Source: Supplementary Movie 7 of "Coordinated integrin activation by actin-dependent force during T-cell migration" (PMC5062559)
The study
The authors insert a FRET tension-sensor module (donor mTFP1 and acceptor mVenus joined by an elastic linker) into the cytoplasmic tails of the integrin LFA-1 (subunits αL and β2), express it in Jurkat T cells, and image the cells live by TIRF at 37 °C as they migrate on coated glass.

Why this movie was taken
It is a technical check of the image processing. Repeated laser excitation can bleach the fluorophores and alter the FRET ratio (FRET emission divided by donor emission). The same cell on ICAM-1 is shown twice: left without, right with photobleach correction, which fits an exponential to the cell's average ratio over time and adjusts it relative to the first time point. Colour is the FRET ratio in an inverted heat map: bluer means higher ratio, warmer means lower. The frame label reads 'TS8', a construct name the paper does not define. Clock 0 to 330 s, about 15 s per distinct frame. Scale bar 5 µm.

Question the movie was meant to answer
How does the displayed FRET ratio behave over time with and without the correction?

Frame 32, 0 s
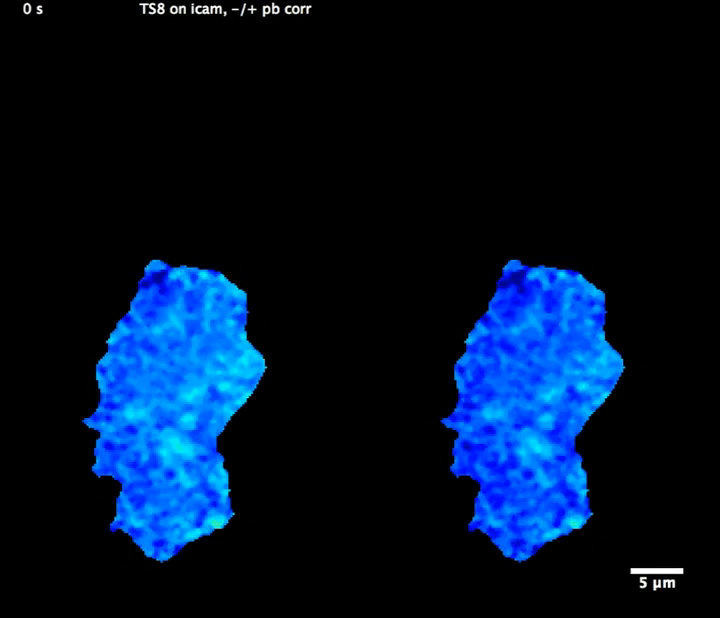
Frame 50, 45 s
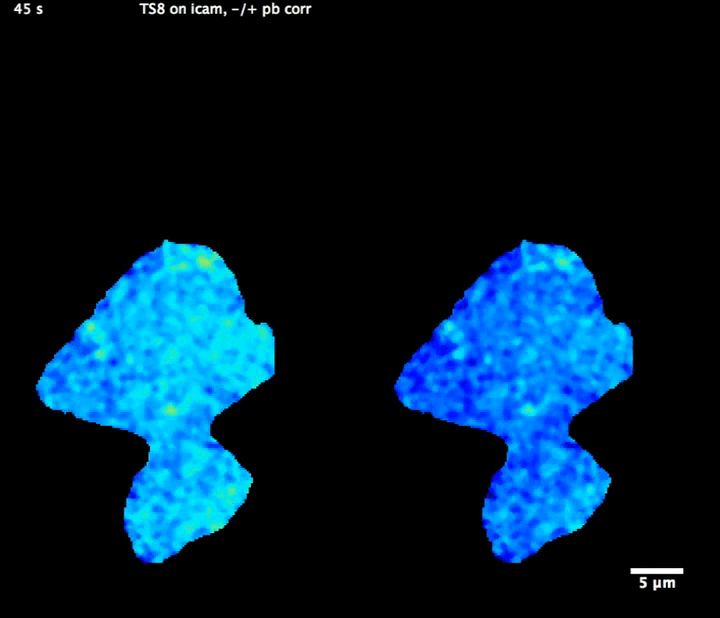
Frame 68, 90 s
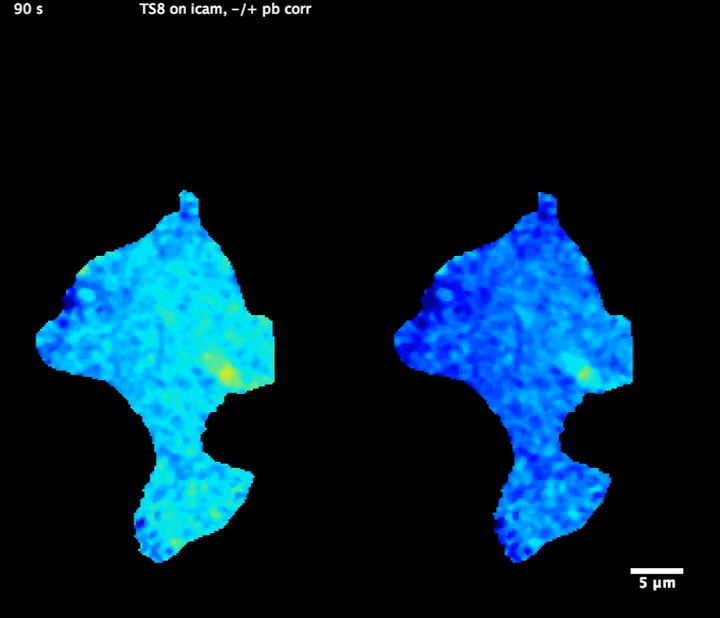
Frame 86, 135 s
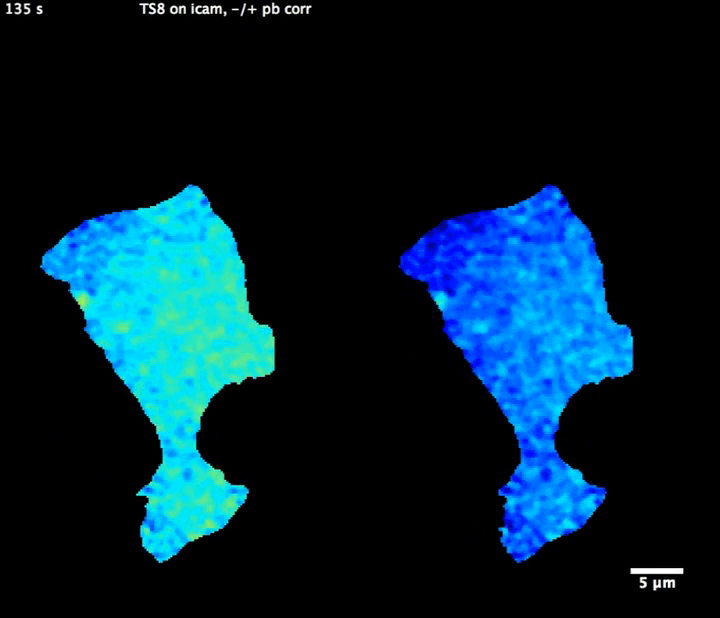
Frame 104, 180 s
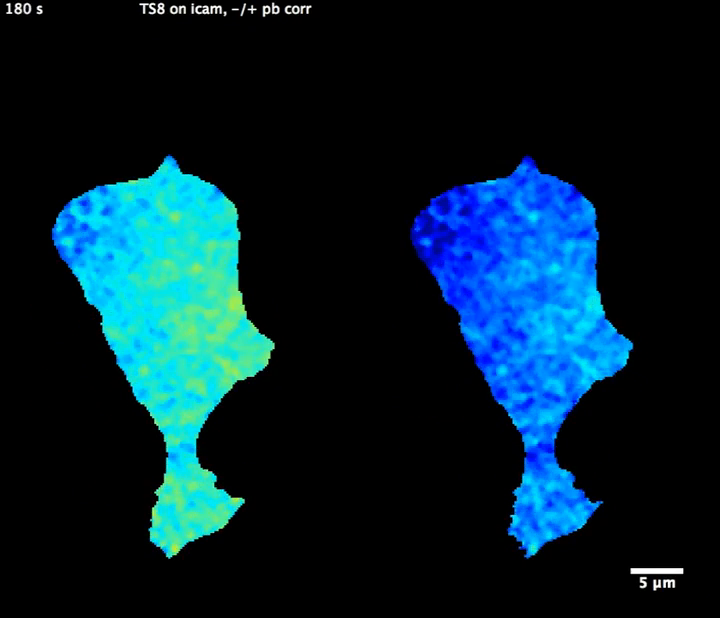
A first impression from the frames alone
A protrusion travels forward along the flank, catches the front, and keeps a high FRET ratio on the way. The frames show the flank lobe's tip moving steadily from beside the waist at 15 s to the front shoulder by about 180 s. By my rough estimate it covers about 20 µm at around 0.1 µm/s, while its sideways reach barely changes. The main front advances only about half as far in that time. Membrane is added on the wedge's forward side and withdrawn on its rear side, so it moves relative to the substrate as well as the cell. The highest ratio stays with it. In other cells, lateral actin waves move protrusions along an edge. Inference: such a wave may continually form new, little-loaded LFA-1 bonds and drop old ones, making it a moving zone of low load. Its nearly constant sideways reach could also mean the image crop is close on that side.

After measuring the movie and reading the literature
Forward-travelling side lobe seen with a no-force sensor
In one crawling T cell a side protrusion travels forward along the flank and merges with the front, but the cell carries the control sensor that is not expected to report force, so its colour gives no evidence of low load on the integrin.

What cannot be tested comes first: there is no actin channel, no raw donor or acceptor image, and no force-bearing sensor in this cell. The cause of the colour and the driver of the movement stay open.

The movement is real, in one event in one cell. The lobe's tip advances 19 µm in 165 s at 0.12 µm/s while the front advances 8 µm at 0.05 µm/s. The edge kymograph shows one continuous ridge. In eight of eight steps from 15 s, new area appears ahead of the tip and old area goes behind it; the next step stalls. Shuffling frames in time supports the drift only modestly (p=0.04, whole movie). The lobe is not cropped; the opposite bulge is.

The colour claim holds in part. At 15 and 30 s, 24% and 16% of the perimeter is bluer than the lobe; from about 60 s the lobe is among the bluest places. A left-to-right gradient exists from the first frame, and the front-left stays blue for two minutes after the lobe has stopped. Newly covered area is bluer than old area in 18 of 20 steps, and in 15 of 18 away from the lobe. The blue follows new area generally, not the travelling lobe in particular.

The load reading fails on the sensor's identity. 'TS8' is the older name for beta2-cTerm, and Supplementary Fig. 7 shows this cell among the cTerm examples. The authors use cTerm because it should not respond to force. The paper plots a positive ratio-protrusion correlation in cTerm cells, opposite to TS5 (Supplementary Fig. 6a), though not with mean edge velocity (6b). New area was also bluer in the second TS8 cell (25 of 36 steps) and in the two NPxF-mutant cells (15/15, 32/39), and not in TS3 or two TS5 cells (22/41, 10/19, 7/37). One no-force cell, alphaL-TS2, lacked it (8/17), so it is not a rule for unloaded sensors. Less-bleached new sensor, dim edges, shading, registration and local environment remain possible.

No other cell of seven shows a comparable travelling lobe; two weak signals at the limit of the test are not counted. Boundary-travelling protrusions are known. In the nearest paper opened, on Dictyostelium, they run front to back or stay fixed on the substrate. Only the forward direction, in one Jurkat cell, is left as new.

Practical point (inference): protrusion-linked ratio gradients appear in the no-force control, so low-force claims for protrusions in this system need comparison with it.

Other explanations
1. Moving zone of little-loaded LFA-1 bonds. For: lobe among the bluest places from 45-60 s. Against: no-force control sensor; blue absent at 15-30 s, persists after travel stops, and occurs in new area away from the lobe. About 2%. That native LFA-1 in the lobe is little loaded is simply untested.
2. Separate stationary protrusions in turn. For: one stall, 135-150 s. Against: continuous ridge, one-sided gain and loss in 8 of 8 earlier steps. About 5%.
3. Fixed gradient from shading or registration alone. For: present at 0 s, same sign throughout. Against: residual beyond a plane from 60 s; new area is bluer also at x>130 px; shading was corrected. About 20% as sole cause.
4. Newly arrived, less-bleached sensor. For: uncorrected index rises 64 to 70 in the lobe but 69 to 99 in the rest, 15-180 s; cell ratio falls about 1.5 to 1.07; new area bluer. Against: gradient precedes bleaching; alphaL-TS2, TS3 and TS5 cells lack it; multiplicative correction magnifies contrast. About 40% as main cause.
5. Whole-cell drift or rotation. Against: tail extreme stays within about 10 px. Under 3%.

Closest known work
Nearest: PMC3305346 (opened): Dictyostelium protrusions travel along the boundary; side bumps on adherent cells are stationary on the substrate, free ones run front to back at about 35 µm/min. Here one runs toward the front on an adherent flank at about 7 µm/min. What is left as new is only that direction, in one Jurkat cell.
PMC5062559 (source, opened): same cell and ratio pattern shown; travel not described.
PMC3914813 (opened): states that protrusions travelling along the perimeter have been observed, citing lateral membrane waves (Doebereiner 2006) and laterally moving bulges (Machacek and Danuser).
PMC6705860 (opened): microglial peripheral ruffles likened to lateral membrane waves, preceding turns; no flank-to-front travel.
Doebereiner 2006 itself was not found by search and was not read.

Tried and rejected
Crop as cause of constant sideways reach: rejected for the lobe side, true for the opposite bulge. Constant high ratio on the way: rejected at 15-30 s. Plane gradient as full explanation: residual remains from 60 s. Travel in other cells: time-shuffled test finds nothing comparable; two weak signals at the test limit are not counted. High ratio in new area as a feature of every no-force sensor: rejected by alphaL-TS2 (8/17). Movie 6 as a test: discarded for overlay contamination. Movie 5 not kymographed. Dim-edge and registration tests impossible without raw channels.

